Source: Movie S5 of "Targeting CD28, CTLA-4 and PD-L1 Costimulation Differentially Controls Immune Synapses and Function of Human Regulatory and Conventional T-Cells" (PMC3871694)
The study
The authors film human T cell clones, either effector (Teff) or regulatory (Treg), meeting antigen-presenting cells (APCs) in vitro, and use blocking antibodies to test what CD28, CTLA-4 and PD-L1 do to contacts, movement, calcium signals and function.

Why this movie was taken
It is the CD28-blockade condition for Treg, to be compared with an untreated Treg movie. Cells of an alloreactive human Treg clone, in their resting state, are loaded with the calcium probe Fura-2 AM and put with the allogeneic EBV-transformed human B lymphoblastoid cells they recognise, on a poly-L-lysine coated chamber at 37°C, with 10 µg/ml FR104, a monovalent CD28 antagonist. Single panel, bright field with fluorescence overlaid. Treg carry the dye: green means low calcium, shifting to red when calcium rises. APCs are unstained, visible in bright field only. One image every 15 s; the caption says about 25 min. No scale bar or clock is seen in the two frames checked.

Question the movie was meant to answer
With CD28 blocked, how do Treg move and interact with APCs, for how long, and does their calcium change?

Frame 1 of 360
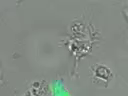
This system pairs resting regulatory T cells with the allogeneic B lymphoblastoid cells they recognise. Normally a Treg crawls over an APC and samples its MHC molecules with its T cell receptor. Recognition activates PLCγ, and IP3 releases stored calcium and opens the plasma-membrane entry channels. In many T cells, that calcium rise helps arrest crawling and stabilise the synapse. CD28, binding CD80/CD86 on the APC, usually strengthens this signal. CTLA-4 competes for the same ligands and, in other T cell work, can favour movement over arrest. FR104 occupies CD28 without cross-linking it and should leave CD80/CD86 free for CTLA-4, so the movie asks what recognition achieves when that balance is shifted.

At the start, the one Fura-2-loaded Treg in view, cut off by the field edge, reports low calcium throughout its visible part, so it shows no sign of a strong receptor signal. Its tapered outline suggests a polarised, crawling cell, though one frame cannot prove movement. It lies beside a granular, unlabelled cell, probably an APC, but whether they touch is unclear. The larger unlabelled cell or small cluster nearby, probably also APCs, extends thin processes, including a long one toward the Treg's side, and no dye-loaded cell is attached to it yet.

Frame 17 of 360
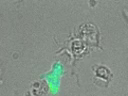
The Treg is crawling and probing with its calcium still low, so CD28 blockade has not stopped it moving. It comes fully into view, rounds up, then elongates again, extending a blunt lobe toward the paired APCs and a thinner side protrusion past the granular neighbour. These shape changes fit amoeboid migration, probably with actin pushing out the front and myosin contraction pulling up the rear. Fura-2 stays in its low-calcium state through most of the cell. The thin, shifting mixed-ratio rims are more likely a mismatch between exposures of a moving cell than local calcium entry.

The APC group now resolves into two joined cells. The nearer one extends and withdraws processes, and one now bends out just ahead of the Treg's front, but a gap still seems to separate them. Without clear contact, low calcium here describes a searching Treg and does not yet test recognition under FR104.

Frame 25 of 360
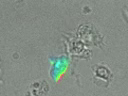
The Treg makes its first apparent contact with the paired APCs, still without a cell-wide calcium rise. It leaves the granular neighbour and extends a narrow front that meets the nearer APC's process. Within about two image intervals, roughly 30 s, that front broadens beside the process while the rear tapers and is drawn up. This fits a switch from directed crawling to spreading and probing, probably with branched actin widening the front and integrins such as LFA-1 beginning to grip. The APC also remodels its bent process into a straighter one alongside the Treg, so both cells are shaping the encounter.

Fura-2 still reports low calcium through most of the Treg. The high-ratio strip follows one flank away from the contact, with the opposite shift on the other flank, so movement between the paired exposures explains it better than local calcium entry. Contact is too recent to blame FR104 for the missing response, since receptor triggering may simply not have occurred yet.

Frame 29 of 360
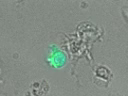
The Treg abandons its spread, polarised shape and rounds up beside the APC within about one image interval, roughly 15 s, with no calcium rise. It pulls in its tapered rear and the broad front that had met the APC's process. Myosin-driven cortical contraction with loosened adhesion probably explains so fast a change. A smooth, rounded edge now faces the APC, apparently across a narrow gap, while small ruffles or blebs sit on the far side and a lobe projects alongside. The first contact therefore looks weakened rather than consolidated into a flattened synapse, although a thin bridge could go unseen.

Fura-2 now reports nearly uniform low calcium. The high-ratio flank vanished with the tapered shape, supporting the earlier motion explanation, so rounding here needs no sustained calcium signal. Ordinary scanning is the simpler explanation for so brief a touch: in other work with human Treg, CD28 antagonists lengthened Treg-APC contacts rather than shortening them [PMC3509022]. The APCs keep remodelling independently, the nearer one sending a stout process toward another unlabelled cell.

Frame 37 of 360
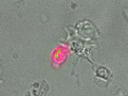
The Treg now fires a cell-wide calcium rise, so FR104 has not prevented a strong response beside the APC. Fura-2 switches from low to high ratio across almost the whole cell within one image interval, about 15 s, and is still high one image later. Unlike the earlier flank strips, this fills the cell, so movement cannot explain it. T cell receptor recognition is the likely trigger: IP3 would release stored calcium, and Orai channels could then sustain it. A central low-ratio streak persists but shrinks, perhaps dye trapped in organelles.

The rise comes first, while the Treg is an oval beside the APC's process; the cell then pushes a broad lobe onto the APC body. Calcium therefore accompanies closer engagement, probably actin-driven, rather than simple freezing. The response comes roughly 45 s after the Treg's narrow front first appeared to touch the APC's process, so that contact, which I called weakened, may have kept signalling through a thin bridge. Whether the contact lasts remains open.

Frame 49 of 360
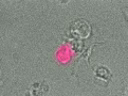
The Treg turns its first calcium spike into a sustained response and consolidates its grip on the APC, despite FR104. Fura-2 stays high throughout the cell for about 45 s more. Stored calcium alone usually gives a briefer rise, so continued receptor signalling with Orai entry is probably holding it up. The central low-ratio streak vanishes within one image, so my suggestion of trapped dye was probably wrong; a region lagging behind the rise or an exposure mismatch fits better.

The Treg first draws in its small trailing lobe and spreads a forked front along the granular APC, probably through branched actin and LFA-1 adhesion. Its body then closes up behind that front, shortening the neck into a broad, synapse-like contact. The cell had crawled about one and a half of its own diameters per minute; over the minute after the rise it travels less than half a diameter. Calcium is therefore accompanied by arrest of crawling rather than of all shape change.

The APCs stay active: the rounder one extends a pointed process toward the Treg and withdraws it, while the granular one reshapes its far-side processes. Only comparison with untreated Treg could show whether CD28 blockade weakens or strengthens this contact.

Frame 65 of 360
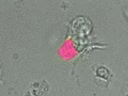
The Treg keeps its calcium high and moulds its face to the granular APC, turning a narrow grip into a broader, synapse-like contact. Over about a minute, it changes from a rounded body behind a forked front into a wedge whose wide, slightly concave side follows the APC. The body hardly travels, so crawling stays arrested while the contact remodels, probably through actin spreading and LFA-1 adhesion. The change is faster in the last 30 s, although sharper focus may exaggerate it.

Fura-2 has now reported high calcium for roughly two minutes, strengthening the case for continued receptor signalling and Orai entry, and showing that this Treg can sustain its response under FR104. A small mixed-ratio tip newly points toward the rounder APC; it is probably a thin, moving protrusion rather than the start of calcium recovery.

The granular APC withdraws its branched processes, then sends out one stout process away from the Treg, so it remains active while held.

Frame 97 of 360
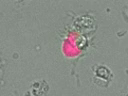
The Treg keeps its calcium high and progressively embraces the granular APC, so under FR104 it is now holding a conjugate with sustained signalling for about four minutes. It first rounds up briefly, and a mixed-ratio rim surrounds its high-calcium core. The rim is gone within about two images, so a change in shape or focus explains it better than calcium recovery. The Treg then extends arms along both sides of the APC, turning its wedge into a crescent. In the last 15-30 s, the arm nearer the rounder APC broadens into a lobe, at the site where I saw a thin tip earlier. Arp2/3-driven actin growth and LFA-1 adhesion probably spread these arms while receptor signalling keeps Orai entry going.

The granular APC bends and shortens its stout process, then loses it and rounds up in the Treg's concavity. This could be a response to contact or its own remodelling. The Treg's lobe now nears the rounder APC among fine processes, but a second synapse is not established.

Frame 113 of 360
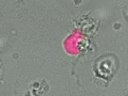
The Treg holds its calcium-high conjugate, now a little over five minutes after the rise began, and starts to engage the rounder APC as well. Its upper arm first curves smoothly over the granular APC, along the border with the rounder one. Within about one image interval it then pushes a pointed lobe up the rounder APC's flank, and that lobe persists. Local actin growth probably drives it while LFA-1 keeps the first contact anchored. The two surfaces now seem to touch, so a second contact is likelier than before, but bright field cannot show receptor clustering there.

Fura-2 briefly reports a mixed ratio in both arms and along the APC-facing edge, while most of the body stays high; the next image is high throughout. Movement between exposures is the likelier cause, though a short local calcium dip is possible. Either way, FR104 has not ended the sustained signal.

The granular APC stays cupped in the Treg, while the rounder APC repeatedly reshapes its fine processes. Another unlabelled cell drifts in beside the conjugate without joining it.

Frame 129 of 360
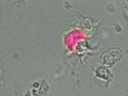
The Treg keeps its conjugate and its high calcium, now for about six minutes under FR104, but gathers its second probe in rather than extending it. Within about one image interval, the pointed lobe on the rounder APC's flank is drawn into a broad, blunt arm wedged between the two APCs, and the whole cell creeps about a quarter of its diameter toward the rounder one. Actin growth in the lobe has probably given way to contraction, while LFA-1 may still anchor the main, concave face. The lobe I said persisted was therefore short-lived, and a second synapse remains unproven.

Fura-2 shows a mixed-ratio edge at this arm's tip in several successive images, finally also along the face gripping the granular APC. A thin, moving margin remains likeliest, but its persistence makes a local calcium dip harder to dismiss. The body stays high, so this is not cell-wide recovery.

The granular APC, still cupped, extends broad ruffles and processes from its free side, while the rounder one flattens and reshapes its extensions. The drifting cell settles beside another unlabelled cell, outside the conjugate.

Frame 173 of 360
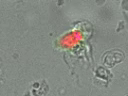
The Treg loosens its embrace of the granular APC, settles between both APCs, and then shows the first drop in calcium through most of its body, nearly nine minutes after the rise. Over roughly two minutes it draws in the arm around the granular APC, turning from crescent to oval, while its other end broadens against the rounder APC. That APC pulls in its ragged processes and rounds up against it, making a second contact likelier. Actomyosin contraction probably gathers the arm while adhesion holds both partners.

Fura-2 had sat at the top of its display range, where further swings would be hidden. Mixed ratios first border the cell briefly; after two nearly all-high images, most of the interior slips slightly below that ceiling within one image, leaving a high patch near the rounder APC. The drop is wider than the earlier rims but shallow, so reduced Orai entry or increased calcium clearance is plausible, though a focus change could contribute. An oscillation and the start of recovery cannot yet be separated, and neither can be assigned to FR104. The Treg also spreads a thin margin away from the APCs, without detaching, while the APC pair extends long processes from its free side.

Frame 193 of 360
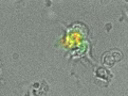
The Treg's calcium does not simply recover: it returns to a uniformly high level, fluctuates between images, then falls further about 10 minutes after the rise. The drop I described last time was therefore transient. Fura-2 alternates between high and slightly lower ratios from one 15 s image to the next before most of the body shifts to a mixed ratio within one image. Pulsed Orai entry against pump clearance could produce this, but images every 15 s cannot resolve such fast oscillations. The last image is somewhat noisier, yet equally noisy earlier images stayed high, so noise alone does not explain the fall.

The Treg shortens yet stays wedged against both APCs, so the falling signal does not mean release. Dye signal also appears over the granular APC, shifting from high to low ratio along with the Treg. A thin Treg arm reaching over or under it is likeliest; transferred dye-bearing membrane is possible. That APC withdraws its long processes, rounds up, then sends one toward an unlabelled neighbour.

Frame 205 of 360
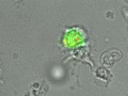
The Treg's calcium rebounds once more and then collapses to its lowest level since the rise, now nearly 11 minutes old, but not all the way back to rest. The fall I described last time was therefore another transient dip. Fura-2 returns to high, drops to intermediate one image later, then to a low ratio through about two thirds of the cell in the next, leaving mixed patches. Even this low stays above the ratio the crawling Treg showed before contact. A bright, whole-cell shift is hard to attribute to movement. Orai entry has probably fallen below what the calcium pumps clear, perhaps because receptor signalling weakened, but a deep oscillation trough remains possible.

The Treg does not leave: it rounds up, still against the granular APC and apparently overlapping the rounder one, so adhesion outlasts high calcium at least briefly. Dye over the granular APC largely fades as the Treg rounds, which favours a withdrawn arm over transferred membrane. That APC replaces fine, branched processes with two stouter ones, one toward its unlabelled neighbour. FR104's part in the fall cannot be judged without untreated Treg.

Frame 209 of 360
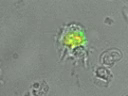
The Treg's calcium partly recovers within one image interval, about 15 s, so the near cell-wide low looks like an oscillation trough rather than the end of signalling. Fura-2 shifts to intermediate ratios through most of the cell, with higher patches in the interior and beside the granular APC. The rebound stays below the earlier plateau; renewed receptor triggering or Orai entry probably now outpaces calcium pumping again. A low-ratio strip along one flank may be movement between exposures, because the cell changes shape at the same time.

The Treg contracts from a round body into a squat one, its lower face following the granular APC's domed edge, so contact is maintained under FR104. The rounder APC's ruffled margin is now exposed around the Treg, supporting close overlap, though not a proven second synapse.

The granular APC rapidly shortens the stout process that reached toward its neighbour, and its remaining processes point away from the Treg, probably through actomyosin contraction and fresh protrusion.

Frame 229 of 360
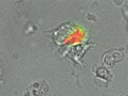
The Treg climbs back to strong calcium signalling over about 30 s, confirming that the deep low was a trough and not the end of the response, now about 12 minutes old under FR104. Fura-2 rises through the cell body over two images, dips partway in the next, recovers by the one after, and slips slightly again. Orai entry probably still outweighs pumping, with pulses of receptor triggering or store refilling behind the swings. The intermediate ratio persists at the thin outer margin, where movement could distort it.

The Treg also reshapes from a squat body into a wedge between both APCs, one face along the granular APC and a slanted one along the rounder APC. The latter rounds up, its ragged margin smoothing, and their border lengthens, making a second contact likelier, though bright field cannot prove a synapse. A faint dye-bearing strand runs down the granular APC's flank for several images, then is lost, probably a Treg arm extended and withdrawn. Both APCs keep sending processes away from the Treg.

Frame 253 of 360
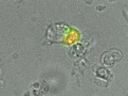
The Treg's calcium now swings through a slower cycle on top of a raised level, still under FR104 about 14 minutes after the first rise. Fura-2 falls to intermediate within one image, climbs over about 45 s to the highest ratio of this interval, then drops again within the next image and stays intermediate. Peaks roughly a minute apart suggest rounds of receptor triggering and Orai entry, with rapid channel closure or pump clearance probably ending each one; focus may contribute.

The Treg meanwhile shifts its grip toward the rounder APC. It sends a thin tail along that cell's underside, then draws it in and rounds into a compact body in close contact. Its border with the granular APC shrinks from a broad face to a short one as that APC narrows and pulls in its side processes, so the first partner may be losing its hold, though the two still appear to touch. A small low-ratio spot appears at the rounder APC's edge, probably a thin Treg protrusion rather than local recovery.

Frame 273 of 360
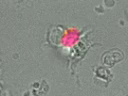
The Treg climbs out of its calcium trough and returns to a strong, nearly cell-wide signal about 15 minutes after the first rise, so FR104 has not exhausted the response. Fura-2 steps from intermediate to high over about 45 s, starting in the interior and on the side away from the low-ratio spot, then holds for about 30 s more. This stepwise climb contrasts with the abrupt first rise; Orai entry gradually outpacing the pumps could explain it, perhaps as receptor signalling renews.

The low-ratio spot at the rounder APC's edge lengthens into a strip, then shifts upward in ratio after the body. This supports a Treg margin sharing the response, with its lag perhaps partly optical. The Treg broadens slightly between its partners.

The granular APC spreads again, widening against the Treg and extending processes from its free side, so my suggestion that it was losing its hold looks less likely. The rounder APC withdraws its ragged processes and rounds up. A smooth, bright body newly beside the Treg could be an APC bleb or an out-of-focus particle.

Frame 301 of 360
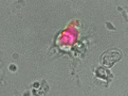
The Treg goes through another calcium trough and rebounds, so under FR104 its calcium is still swinging, nearly 17 minutes after the first rise. Fura-2 slips slightly, then within about one image drops to intermediate through most of the cell with low patches near its margin, stays there into the next image, and returns to high in the one after. This trough matches the other mid-level ones and is shallower than the single near cell-wide low. The body then slips partway for two images before returning to high. Orai entry probably slows while pumps clear the cytosol, then resumes with renewed receptor triggering. The patch near the rounder APC again follows the body at a lower ratio, fitting a shared response.

The Treg and rounder APC come to overlap strongly during the trough. The APC's broad free side shrinks to a crescent around the Treg, so it is probably retracting beneath it or cupping it. Lower calcium therefore does not mean release. During the second, partial dip, the Treg pushes a blunt, dye-bearing lobe away from both partners within about one image. Actin growth probably drives it, as new probing or early repolarisation, but the body stays attached.

The granular APC compacts and loses most branched processes. The bright body vanished within one image, favouring a drifting particle.

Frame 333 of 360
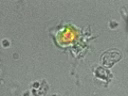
The Treg's calcium keeps swinging under FR104, nearly 19 minutes after the first rise, and the cell gives up its outward probe without leaving. Fura-2 drops to an intermediate ratio, as far as in the previous trough, returns to high, and repeats a shallower cycle, with peaks roughly 30-45 s apart; it then declines over about 30 s to intermediate and stays there, leaving a high centre and a low-ratio margin. Repeated Orai entry against pump clearance probably continues, though imaging every 15 s may miss faster swings. Earlier troughs reversed, so this decline need not be the end.

The blunt lobe narrows to a pointed tip, then is drawn back and the Treg rounds up, probably as actomyosin contraction replaces actin growth. My suggestion of early repolarisation therefore looks wrong; this was probing.

The rounder APC loses most of its processes and forms a smooth, rounded outline that largely encloses the Treg's dye, so one cell probably lies over the other. The granular APC spreads again and extends branched processes away from the Treg, apparently still touching it.

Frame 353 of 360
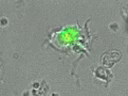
The Treg enters its deepest and longest calcium trough since the rise, now about 20 minutes old; the one earlier low of this kind lasted a single image. Fura-2 briefly strengthens around a high core, then falls from intermediate to low within about two images and stays low for roughly 30 s more, leaving only a small mixed-ratio centre. The ratio still does not fall back to that of the crawling Treg before contact. Orai entry has probably dropped below pump clearance as receptor triggering wanes. The earlier rebounds mean that an oscillation is still possible, so this is not proof of recovery or of a CD28 effect.

The Treg stays compact and attached, so adhesion again outlasts high calcium under FR104. The rounder APC stops enclosing it so evenly: it draws out a pointed, ruffled margin beyond the Treg, on the side away from the granular APC. That partner lengthens its branched processes and thickens one along a thin strand. Low-ratio dye over the granular APC strengthens, and it was already low while the Treg body was still intermediate with a high centre. Other unlabelled cells show no such dye. A thin Treg arm is likely, though its ratio is unreliable where so faint, and transferred dye-bearing membrane is now harder to exclude.

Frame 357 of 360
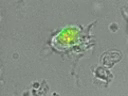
The Treg begins to climb out of its long calcium trough within one image interval, about 15 s, so the low state was again not the end of the response, now about 20 minutes old under FR104. Fura-2 shifts from low to intermediate through most of the cell, with a few higher spots in the interior, while one outer flank stays low. Renewed receptor triggering with Orai entry is probably overtaking the pumps, but the rise is partial, and whether it reaches the earlier plateau is open.

The Treg stays compact and attached, while the rounder APC pulls in its pointed, ruffled margin and closes into a smooth, rounded edge around it, probably by actomyosin contraction. The granular APC swings one process outward and rearranges the others, keeping its long thin strand. The low-ratio dye over it fades and spreads in the same step, which favours a moving Treg arm over transferred membrane, although focus could contribute.

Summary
A Treg crawls, samples an APC through its T cell receptor, and turns recognition into calcium release, probably sustained by Orai entry, while adhesion holds the pair. At one image per 15 s, the movie's 90 images cover about 22 min. Under FR104, one Treg crawled with low calcium at about 1.5 cell diameters per minute, touched the granular APC at about 1.3 min, briefly rounded up, and fired a cell-wide rise at 2 min. Its movement then slowed to about a fifth of a diameter per minute, enough to creep about one diameter along the APC pair in five minutes, while it spread from a compact grip into a crescent around the granular APC by about 6 min. Calcium sat near the top of the display range until about 10.5 min, where changes could be hidden, then swung repeatedly. Most falls reached only mid-range; two went deeper, a single image near 13 min and a longer one at about 21.5-22 min. Neither returned to the ratio seen before contact. The first deep low rebounded to high; the last had recovered only partly at the end. Meanwhile the Treg shifted its grip toward the rounder APC, which largely enclosed it for a time. Both APCs kept remodelling, and the Treg never visibly left.

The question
With CD28 blocked, this Treg moved actively, largely stopped crawling at an APC and stayed in apparent contact for about 21 min, until the movie ended, so the full duration is unknown. Its calcium rose strongly (low at frame 29, high by frames 33-37), then fell and rebounded (173-301) and was intermediate late (357). In the untreated Treg movie, the Treg followed longest also lingered among APCs but kept only low to intermediate, fluctuating calcium, never the top of the range; the two display scales may differ. In published human Treg data, CD28 antagonists lengthened contacts from about 5 to 14 min and raised calcium peaks from about 0.49 to 0.68 per minute [PMC3509022]. This cell fits that direction. One treated Treg cannot prove it, CD28 occupancy is not measured, and CTLA-4's role is not visible.

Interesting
First, the calcium plateau gave way to swings, with troughs roughly 0.75 to 2 min apart. This could mean intermittent receptor triggering or feedback between Orai entry, membrane potential and pumping; mouse T cells conjugated to B cells also show calcium oscillations, more often than lone cells [PMC7084896]. I am confident of the large swings, less of their period or cause, as focus and image noise contribute. Faster imaging, with Orai or MHC blockade during the swings, would test this.

Second, contact survived the deep troughs, so adhesion may not need calcium at its peak level. I am fairly sure of the contact, but the troughs were short and did not reach the resting ratio, so the movie does not show adhesion at resting calcium. Clamping calcium low with a chelator after conjugation, with or without LFA-1 blockade, would test it.

Third, the Treg engaged a second APC, and faint dye appeared over the granular one but not over other unlabelled cells. Together these could mean serial scanning, with thin Treg arms or membrane exchange. I am moderately sure of the second contact and unsure about exchange. Three-dimensional imaging with separate membrane labels on Treg and APC, plus tagged CD80/CD86, could separate overlap from transfer.

